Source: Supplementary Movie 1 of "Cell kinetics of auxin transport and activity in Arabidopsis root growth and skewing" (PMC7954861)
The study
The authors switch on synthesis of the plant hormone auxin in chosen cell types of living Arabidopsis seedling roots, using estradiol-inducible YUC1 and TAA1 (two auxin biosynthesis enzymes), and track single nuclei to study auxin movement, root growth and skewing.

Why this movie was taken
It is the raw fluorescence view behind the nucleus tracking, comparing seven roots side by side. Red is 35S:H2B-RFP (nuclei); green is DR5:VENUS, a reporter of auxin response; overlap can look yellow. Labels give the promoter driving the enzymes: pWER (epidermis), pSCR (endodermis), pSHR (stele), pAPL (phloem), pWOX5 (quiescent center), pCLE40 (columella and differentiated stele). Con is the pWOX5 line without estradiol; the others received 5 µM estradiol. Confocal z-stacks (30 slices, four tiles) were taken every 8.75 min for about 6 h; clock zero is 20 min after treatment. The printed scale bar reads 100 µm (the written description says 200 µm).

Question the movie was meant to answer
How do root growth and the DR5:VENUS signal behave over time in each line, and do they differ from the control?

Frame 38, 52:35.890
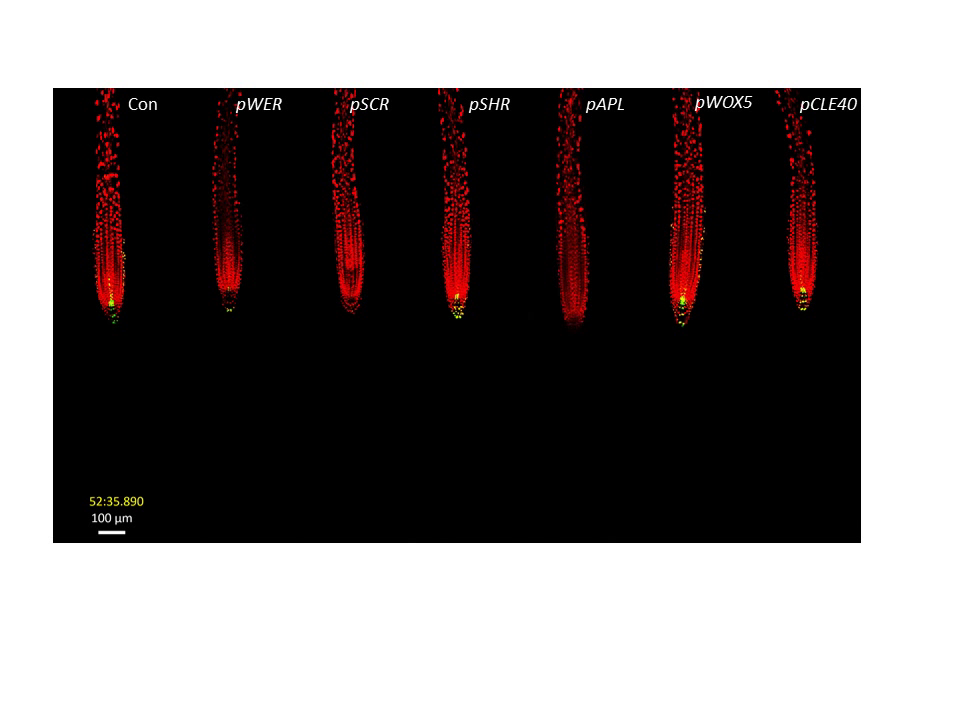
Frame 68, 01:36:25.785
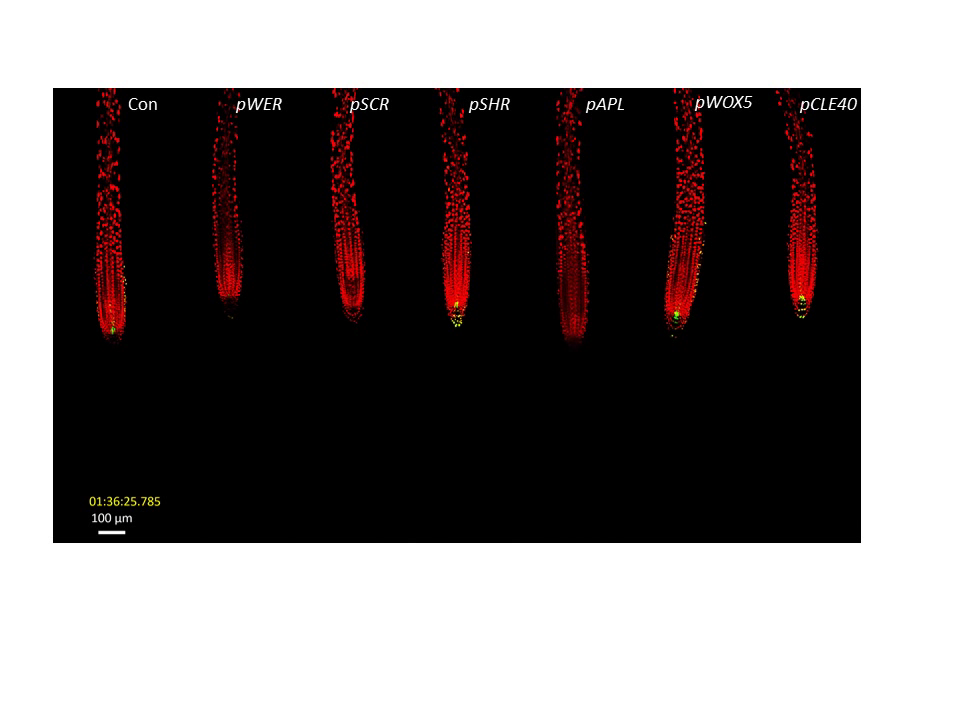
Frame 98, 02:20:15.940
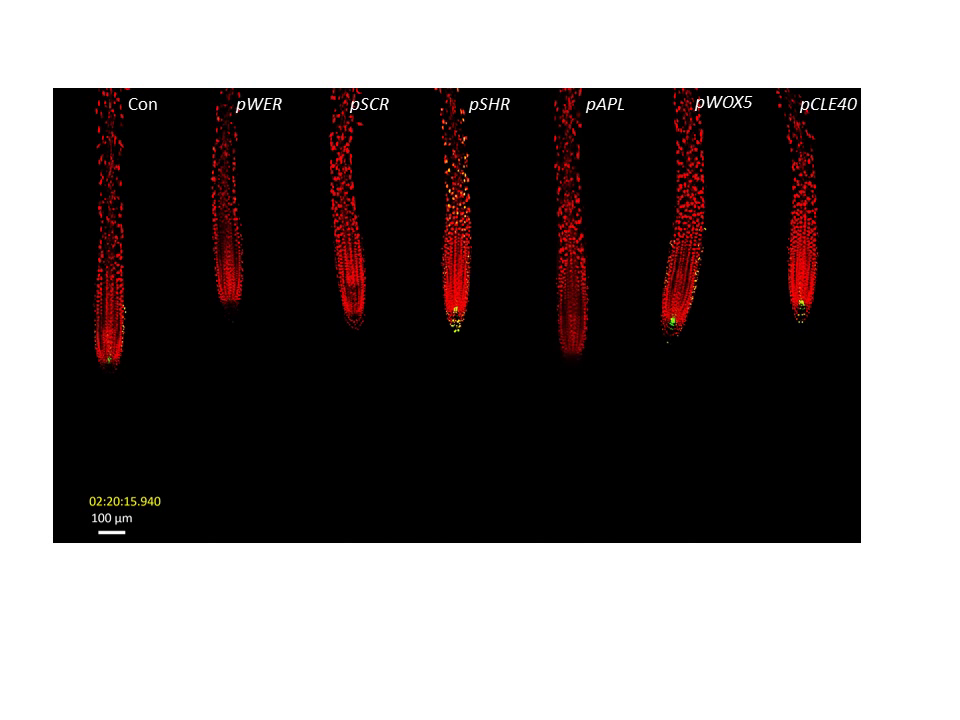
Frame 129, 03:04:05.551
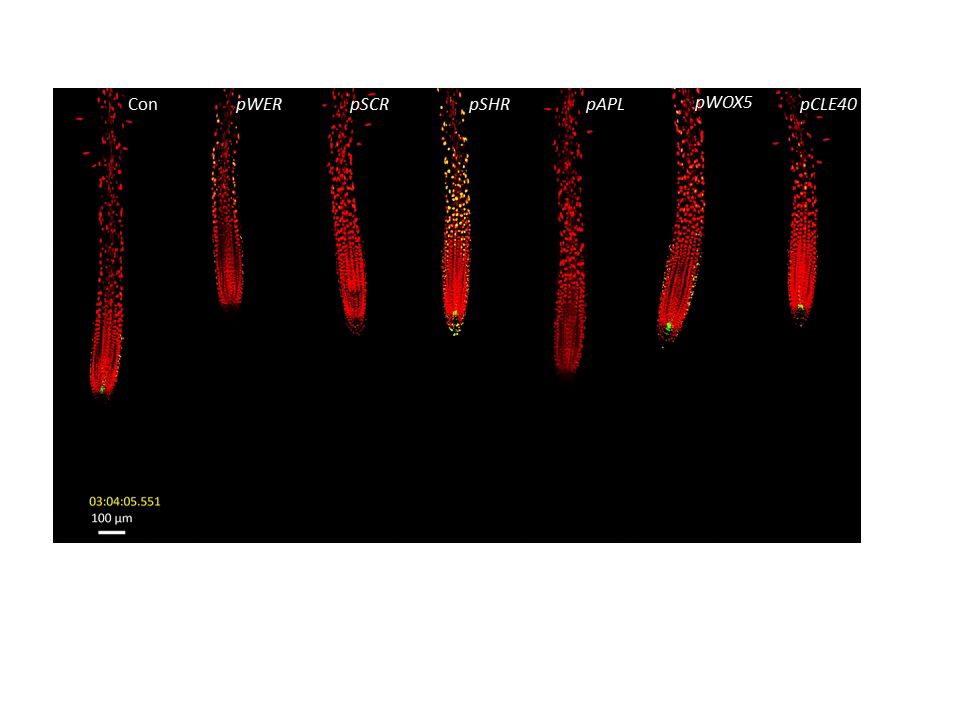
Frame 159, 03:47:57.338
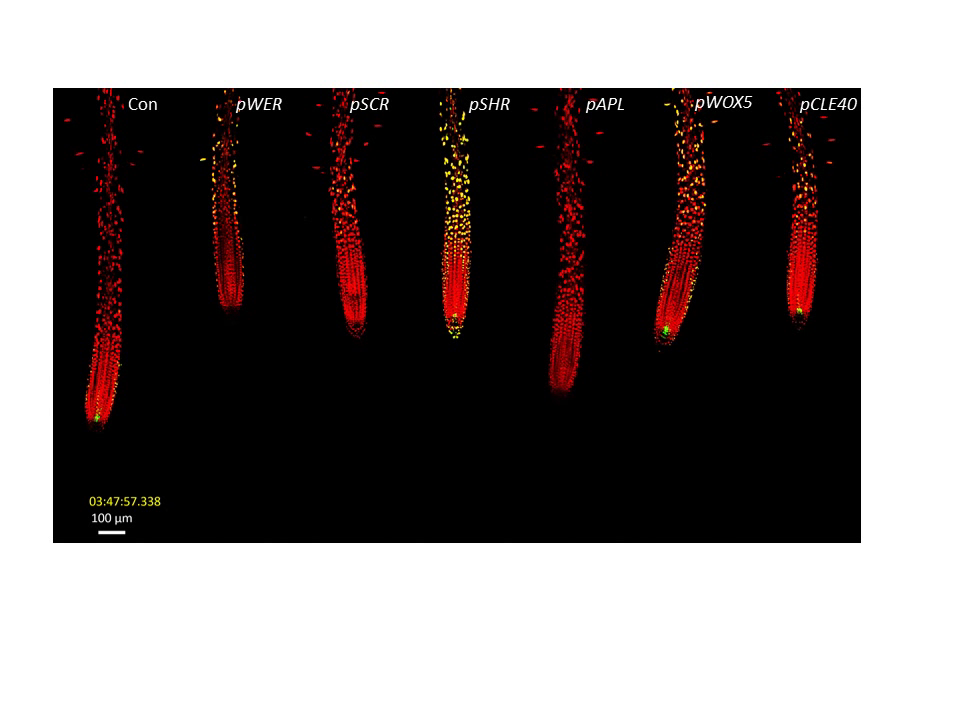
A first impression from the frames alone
PSCR is strongly inhibited about 1.5-2 h before any visible DR5 spread, and has the weakest reporter of the five. Seen: pSCR growth falls to about half its previous rate by 116 min after estradiol and further by 160 min, while scattered DR5:VENUS behind the meristem appears only around 230-240 min and stays weaker than in pSHR, which is similarly still. Established: auxin can slow elongation in minutes by rapid signaling. Inference: rapid signaling may saturate at auxin levels below the DR5 threshold, or a few cells, such as endodermis, may limit growth of the whole organ.

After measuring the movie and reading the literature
Root slows before the auxin reporter lights up
One root making extra auxin in its endodermis slowed well over an hour before its auxin reporter lit up, but all five responding roots in the movie slowed first, the paper already plots this, and the weak reporter of this root is not a lasting property of the line.

Does a root that makes auxin in its endodermis stop growing before its auxin reporter responds, and does that say something special about the endodermis? The tests of cause (dose series, auxin sensor, afb1, uninduced pSCR over these hours) cannot be run here, so only timing is shown.

The timing holds. The single pSCR root peaked near 83 µm/h, averaged 51 between 72 and 116 min after estradiol, 36 up to 160 min and about 20 afterwards, while the control ran at 117-156. Its reporter rose only at 222-239 min and ended weakest of the five responding roots. The shootward nuclei were stationary early, so late drift is not the cause.

The order is general in this movie. Growth halved before DR5 rose in 5 of 5 responding roots, whatever threshold I chose (100 of 100 settings). The pSCR lag was longest in 75 of 100 settings, with a median of 107 min against 58 in pSHR and 84-92 in the other three, but in 38 settings the two longest lags differed by less than one time step. pSCR was not early to slow, and late on it moved faster than pSHR (23 against 8 µm/h), so 'similarly still' is generous.

The weak reporter is not a lasting property of the line. This root's native tip signal was dim at time zero, as in pAPL only. In Fig. 3a one of three pSCR rows is nearly dark and two reach about the pWER level. At 6 h Fig. 1f shows strong pSCR signal, and at 24 h Fig. 5c puts pSCR epidermal signal no lower than pSHR. I infer that the movie shows the dim replicate. Two results count against dimness being everything: pooled Fig. 4 also shows late, sparse DR5 in pSCR, and onset scaled to this root's own final value is still latest. A lower or later early auxin response is plausible, resembling 20 nM IAA, although YUC1 induction is as high as in pSHR.

Rapid signalling ahead of transcription is established elsewhere. Saturation below the DR5 threshold is untested. Endodermal control of the organ is disfavoured, because the endodermal source is the mildest of the five responders.

The paper states that velocity changes within minutes while DR5 appears after about 2.5 h, and Fig. 4 plots it for pSCR. What is left is a possible extra delay in one dim root.

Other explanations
1. Lower or later effective auxin in pSCR, enough to slow growth but slow to raise DR5 (about 40% as a contributor, overlapping the best account). For: mildest inhibition in Fig. 3b; late speeding-up here, resembling 20 nM IAA, which inhibits then partly recovers; Supp. Fig. 4 shows pSCR reporter strongest away from the tip at 6 h. Against: YUC1 mRNA at 90 min is no lower than in pSHR; strong 7-day inhibition.
2. Rapid signalling saturating below the DR5 threshold (about 12%). For: rapid inhibition is established. Against: no dose data with DR5; growth halves only 90-140 min after estradiol, a time that includes enzyme induction and does not identify a receptor.
3. Endodermis limits growth of the whole organ (about 4%). Against: pSCR is the least inhibited of the five responders in Fig. 3b, and epidermal, stele, QC and columella sources stop growth as well or better.
4. Imaging or line sickness slows pSCR without induction (about 3%). Against: uninduced pSCR roots have normal length at day 4 and growth to day 11; control and pAPL keep growing at over 85 µm/h in the same movie. Not tested over these 6 h.
5. Focus, field or bleaching loss explains the dimness (about 10%). For: pWER tip signal falls from 202 to 18, so tip signal is not robust. Against: pSCR is dim at time zero.

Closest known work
Nearest: PMC7954861 (source, opened). Same movie, line and order of events, plotted in Fig. 4 and stated in general in the text. Left as new: only the measured lag for one pSCR root, and that it is longest in 75 of 100 settings.
PMC10264606 (opened, passages): review; auxin inhibits root elongation within 2 min, reversibly, non-transcriptionally, needing AFB1 with TIR1/AFBs. Same principle; differs in having no tissue-specific synthesis.
PMC11427834 (opened, passages): review separating slow transcriptional from rapid AFB1-linked root responses. Same principle; no endodermal synthesis.
PMC7048394 (seen in search, not opened): TIR1/AFB genetics.
PMC6104345 (Fendrych et al. 2018): not in the open collection; known here only through the reviews.

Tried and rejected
The first tracking run and the control panel in a check locked onto the slide border and scale bar; both discarded and redone.
'DR5 onset at 20 min' for control and pWOX5 by bright-pixel fraction reflects pre-existing signal or label text, not induction.
Scaling each root to its own final value did not remove the late pSCR onset.
Varying thresholds: pSCR lag is longest in 75 of 100 settings, pWER in 19, pWOX5 in 4, pCLE40 in 2, so the ranking is not firm.
Searches for tissue-specific auxin synthesis with DR5 timing, and for endodermal control, gave nothing closer.

